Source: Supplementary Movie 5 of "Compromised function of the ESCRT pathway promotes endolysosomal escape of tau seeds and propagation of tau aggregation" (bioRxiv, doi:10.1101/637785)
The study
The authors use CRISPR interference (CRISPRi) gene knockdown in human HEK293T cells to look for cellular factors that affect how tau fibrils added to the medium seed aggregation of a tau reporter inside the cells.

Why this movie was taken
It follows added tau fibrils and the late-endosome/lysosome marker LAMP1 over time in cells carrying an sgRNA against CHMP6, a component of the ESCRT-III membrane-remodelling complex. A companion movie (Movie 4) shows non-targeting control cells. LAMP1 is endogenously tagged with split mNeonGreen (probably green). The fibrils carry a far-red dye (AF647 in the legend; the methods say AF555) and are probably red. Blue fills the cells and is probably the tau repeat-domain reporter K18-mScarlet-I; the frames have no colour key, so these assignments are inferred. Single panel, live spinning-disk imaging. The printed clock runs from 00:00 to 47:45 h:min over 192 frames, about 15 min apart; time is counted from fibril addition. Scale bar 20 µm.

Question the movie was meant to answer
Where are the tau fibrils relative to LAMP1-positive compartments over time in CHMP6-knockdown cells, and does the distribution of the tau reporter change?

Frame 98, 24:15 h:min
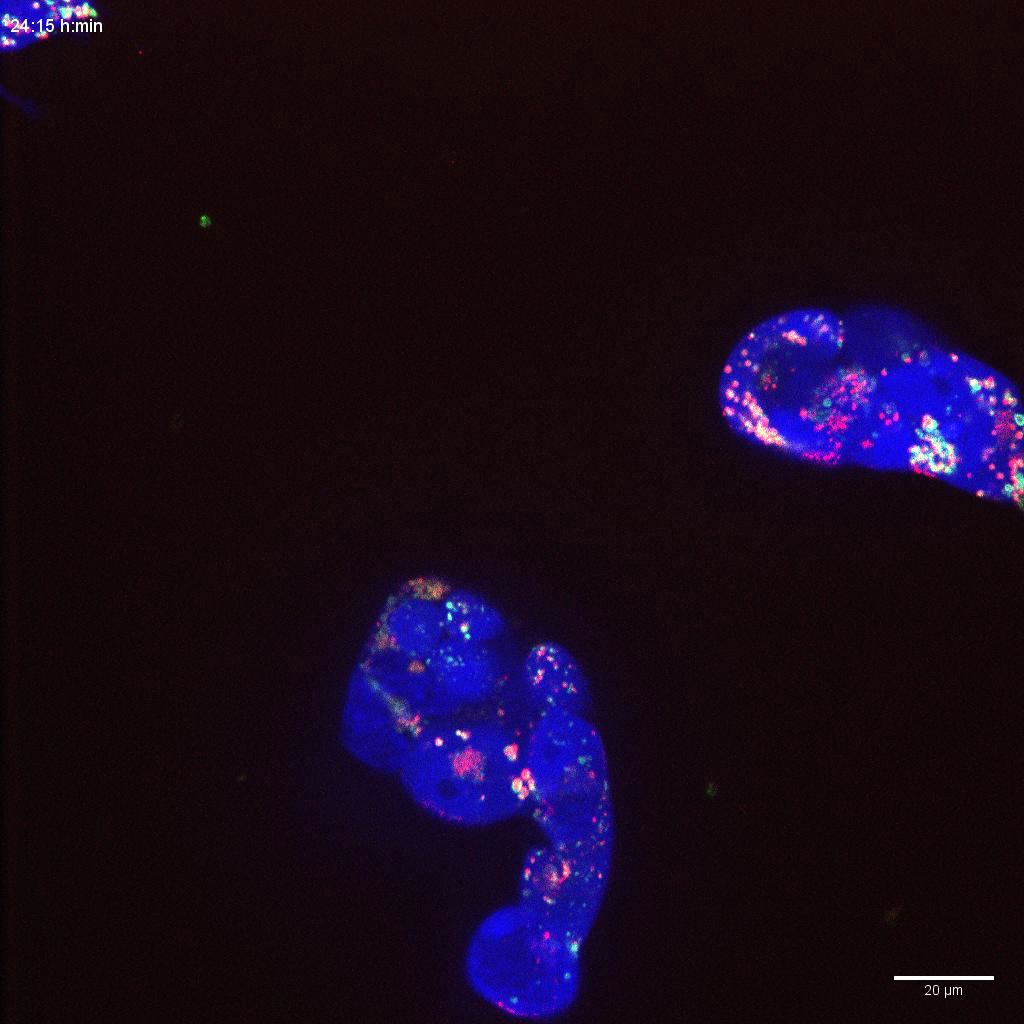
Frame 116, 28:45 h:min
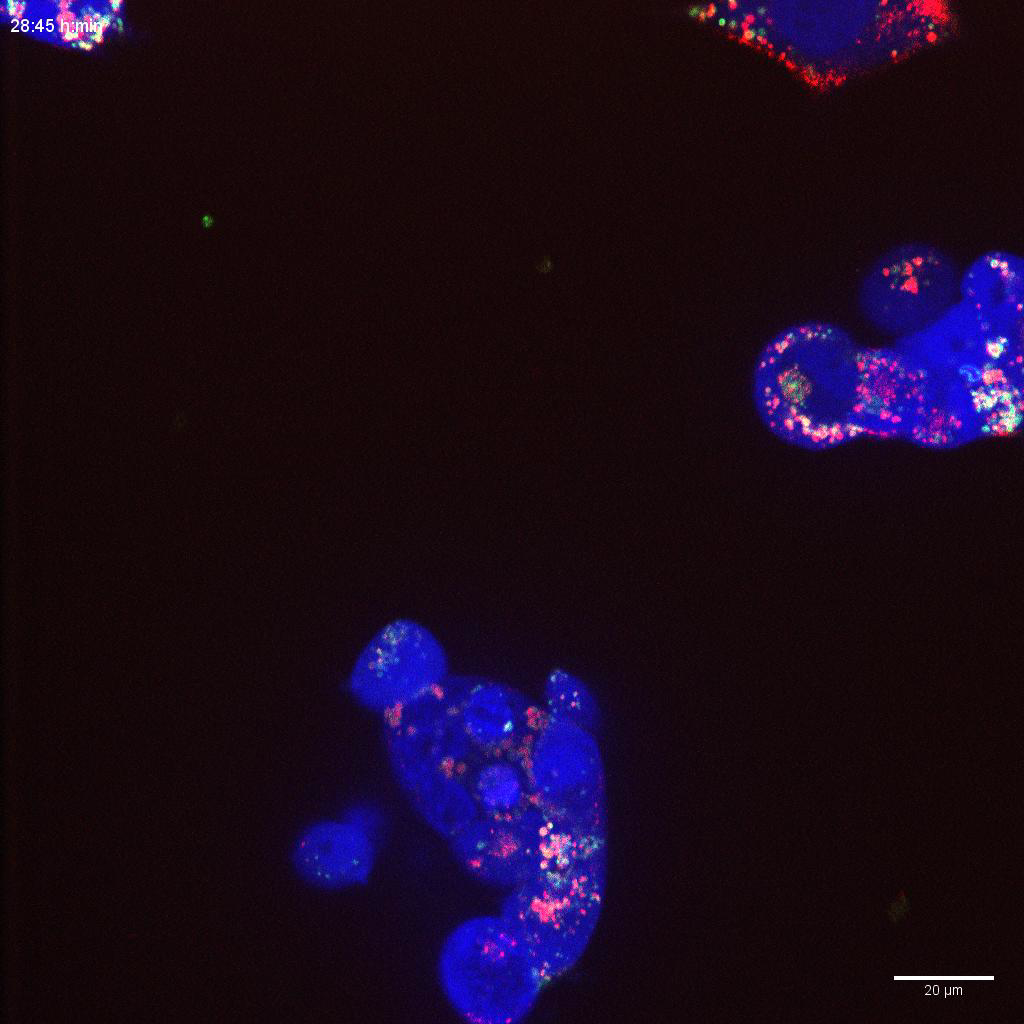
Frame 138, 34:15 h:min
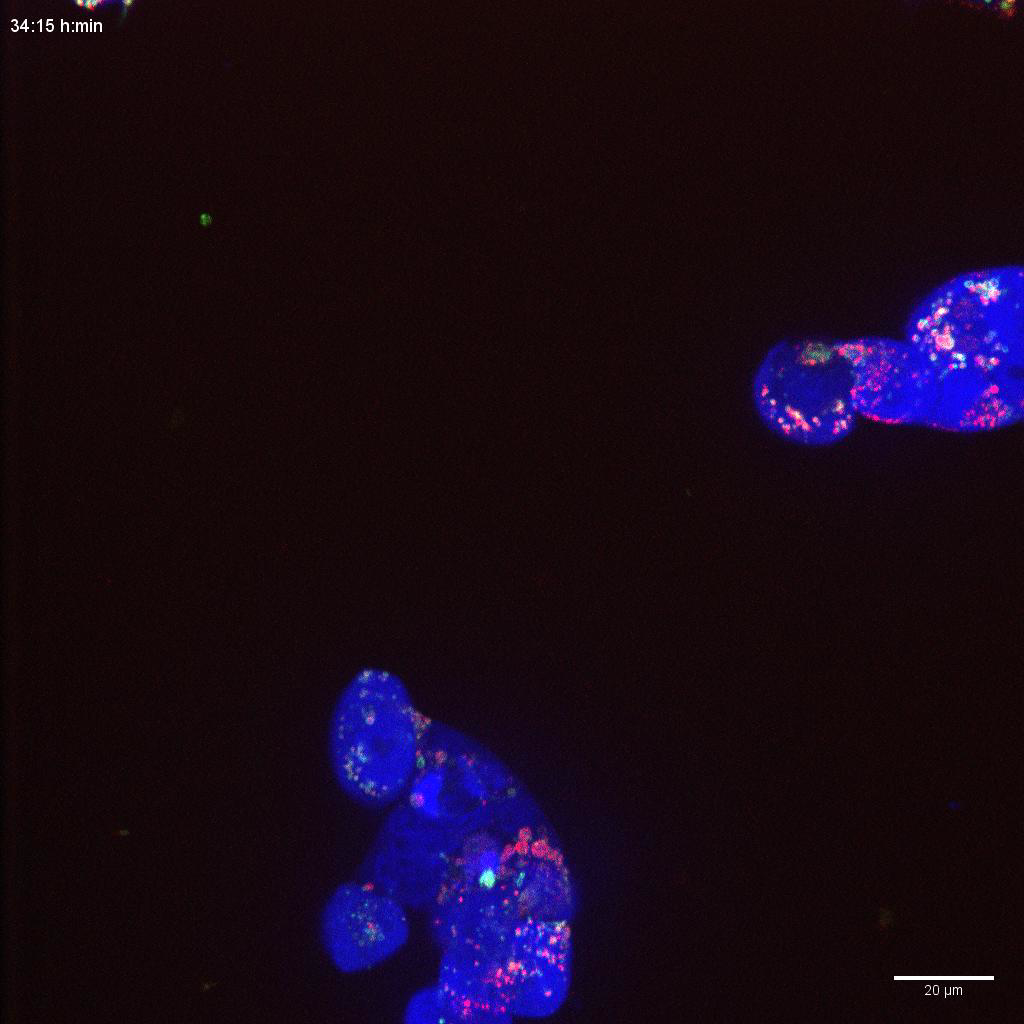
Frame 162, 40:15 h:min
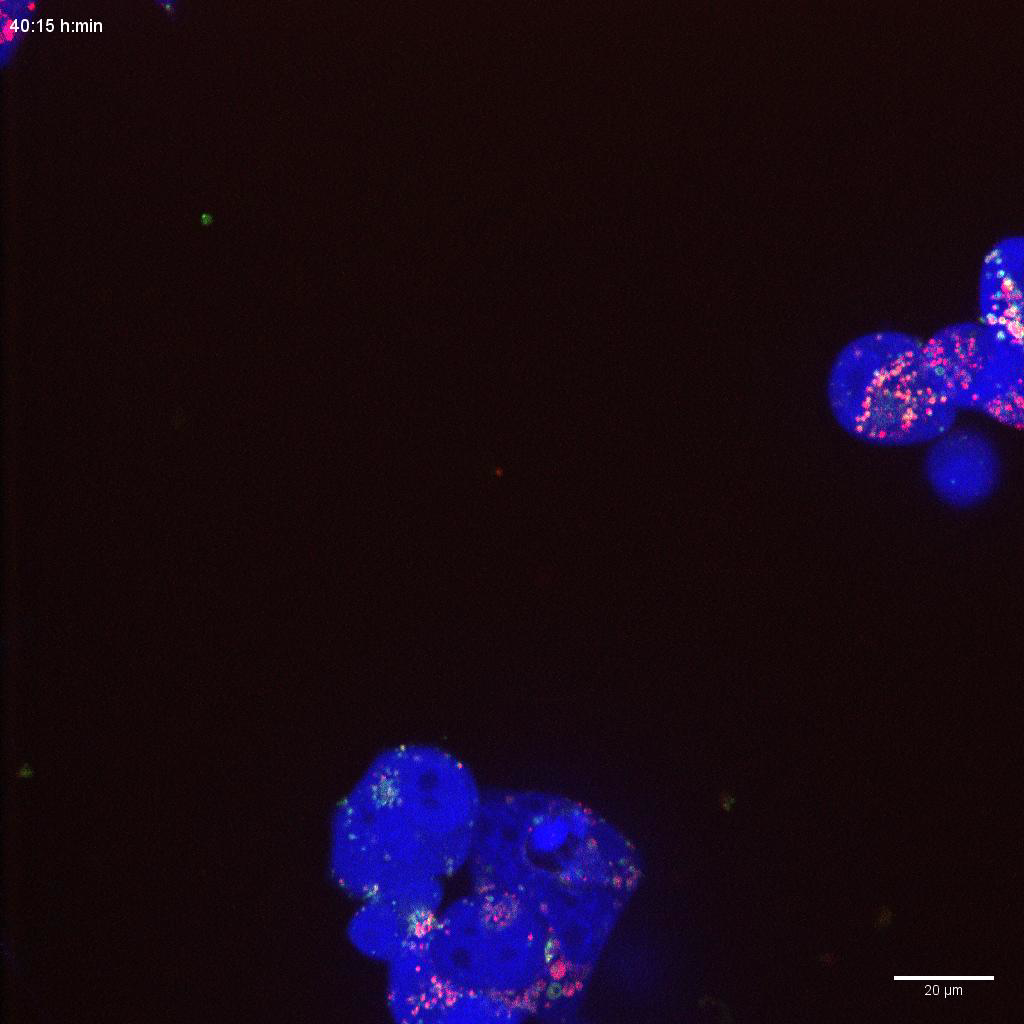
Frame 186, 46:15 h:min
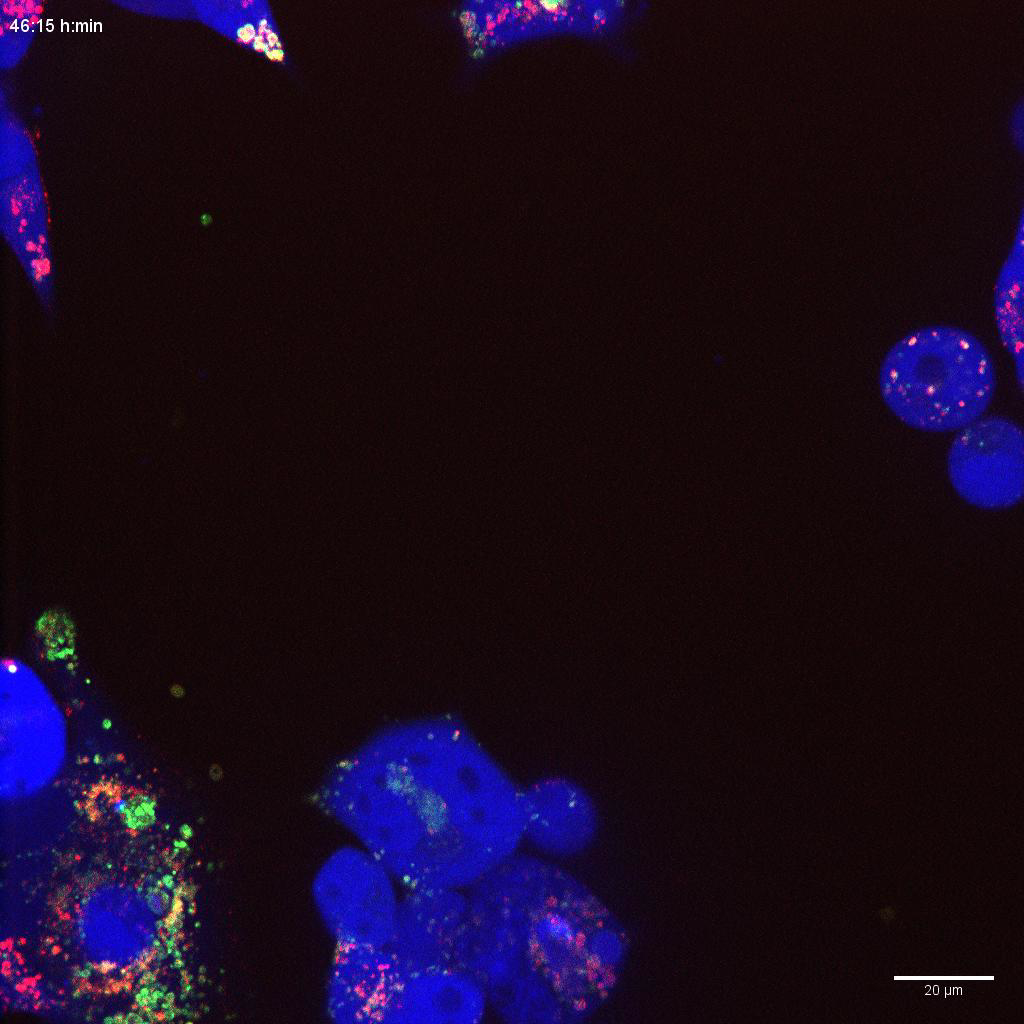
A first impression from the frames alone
Large, round, LAMP1-poor fibril bodies form within hours, line up along a cell boundary and then disperse. Seen: loose fibril vesicles gather from about 31:30. By 33:15–34:15 they make an arc of round bodies clearly larger than earlier fibril puncta. Several look granular or hollow, with little LAMP1. A fibril-poor LAMP1 ring lies nearby without merging. The arc loosens from 35:15, although large bodies remain at least to 38:00. Known: ESCRT loss can enlarge endosomes and block intralumenal vesicle formation. Inference: these could be swollen, maturation-arrested endosomes with fibrils held at the limiting membrane, which is a plausible staging point before escape. Rivals are macropinosomes, phagocytosed material, or lysosomes with weak tagged LAMP1.

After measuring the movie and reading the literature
Large fibril-filled vesicles also occur in control cells
In one knockdown cell, round vesicles about 2-3.5 µm wide full of added tau fibrils crowd against a boundary for about three hours, but vesicles just as large occur in the control movie; the knockdown ones have a weaker lysosome marker and more often a dim centre, and the paper already reports lower overlap of fibrils with that marker.

Missing first: no organelle markers, electron microscopy, rescue or per-cell knockdown test is available, and bodies per cell could not be counted reliably. The knockdown evidence is one cell in one movie.

Cells take up added tau fibrils into endosomes, which normally mature into LAMP1-coated lysosomes. ESCRT-III, including CHMP6, shapes and repairs these membranes. The first reader saw large, round, LAMP1-poor fibril bodies form an arc and suggested swollen, arrested endosomes.

The bodies are real. In frames 130-141 they cap a rounded, brighter-blue disc, then separate by 144-150. Fourteen of 21 measurable bodies are at least 2.4 µm wide; the largest is 3.45 µm. They did not newly form: similar bodies lie in the cluster at frames 104-127, and counts above 1.8 µm do not rise. Against this, counts above 2.2 µm rise from 1-2 to 5 between frames 128-132 and 136-140, so some growth, fusion or focus change is possible.

The decisive test was the control. In Movie 4, 13 of 15 measurable bodies are at least 2.4 µm (medians of all fits equal, p=0.82), often around nuclei in dim-blue cells. Swelling specific to CHMP6 loss is therefore not supported. Whether there are more per cell is untested.

Several measurements do favour the first reader. A LAMP1 rim brighter than the centre is seen in 2 of 21 knockdown but 9 of 15 control bodies; rim green is 27 against 39 grey levels and rim G/R 0.22 against 0.32; dim red centres occur in 6 of 21 against 1 of 15. Six of 15 control bodies also lack a rim. Bodies recur across frames, picks were unblinded, display scaling is unknown, and some granularity is compression. LAMP1 also varies strongly between cells of this movie. A maturation defect is possible, not shown.

Fig 4B labels blue Hoechst/BFP, so 'reporter-poor' is unsafe. The dim-blue cell also holds condensed blue objects, one in a vacuole, suggesting death or engulfment nearby.

The paper already reports lower fibril-LAMP1 overlap in knockdown (Fig 4C, about 0.35-0.4 against 0.8) and large LAMP1 vesicles without fibrils (Fig S1B). Swollen aggregate-filled lysosomes up to 2 µm are described in tau-treated astrocytes (PMC13277937).

Best reading (about 0.6): fibril-loaded late endosomes or lysosomes of ordinary size, gathered for a time, with weaker LAMP1. Seen: size, weak rim, gathering. Inferred: identity and cause.

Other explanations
1. Swollen, maturation-arrested endosomes caused by CHMP6 loss (first reader): about 0.18. For: rim in 2 of 21 vs 9 of 15, dim centres in 6 of 21 vs 1 of 15. Against: same size in control; 15 of 21 not clearly dim-centred; one cell; no marker. Swelling is unsupported; arrest without swelling is untested.
2. Cell-to-cell difference in tagged LAMP1 or in knockdown, as sole cause: about 0.12. For: one top-right cell in the same movie has bright fibrils with nearly no green (G/R 0.12-0.21), while one late dim-blue cell has many bright LAMP1 rings. Dim blue may mean less CRISPRi protein, because Fig 4B labels blue Hoechst/BFP. Not tested: knockdown per cell.
3. Phagocytosed dead-cell material: about 0.08. For: condensed bright-blue objects in the same cell, one in a dark vacuole at frames 139-160. Against: no added blue seen in the arc bodies; they resemble control vesicles.
4. Macropinosomes: about 0.02. They last for hours and occur at the same size in control.
5. Escaped cytosolic fibril clumps: cannot tell without a membrane or galectin marker; round, sometimes dim-centred outlines argue against.

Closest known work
Nearest: 10.1101/637785 (source preprint, opened at passages and figures; journal version not in the open collection). Same: LAMP1-poor fibrils in CHMP6 knockdown. Left as new: only a description of large bodies with weak LAMP1 and sometimes dim centres in one cell at about 29-37 h.
PMC13277937 (opened at keyword passages). Same: swollen lysosomes up to 2 µm packed with aggregates in tau-fibril-treated astrocytes. Differs: cell type, not CHMP6.
PMC5569475 (opened at keyword passages). Same: a fibril-forming peptide enlarges LAMP1 vesicles, and dominant-negative VPS4A models multivesicular-body dysfunction. Differs: amyloid-beta, neurons and N2a cells.
PMC8627557 (abstract only). HD-PTP loss blocks sorting and holds cargo in Rab5-rich endosomes; differs in protein and cargo.

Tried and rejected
Automatic blob detection merged clusters, and a random gallery showed clumps, out-of-focus spots and green objects. Its numbers for frames 124-156 were 5.6 (knockdown) and 24.8 (control) round large candidates per frame, rim green 31 vs 58; not used, because cell numbers differ and many candidates are not single vesicles. Hand picks were used instead, unblinded. Three fits failed by eye (0.61 µm in each movie, 1.39 µm in control): kept in medians and p values, left out of the n-of-N counts (22 to 21; 17 to 15). One failed fit is the biggest control body (frame 144, about 22 px or 4.5 µm by eye). Full-resolution granularity was rejected as proof of hollow rims. No repeated frames were found. The first picture script failed; one paper read used a wrong id. Searches on ESCRT loss with enlarged endosomes gave nothing closer.

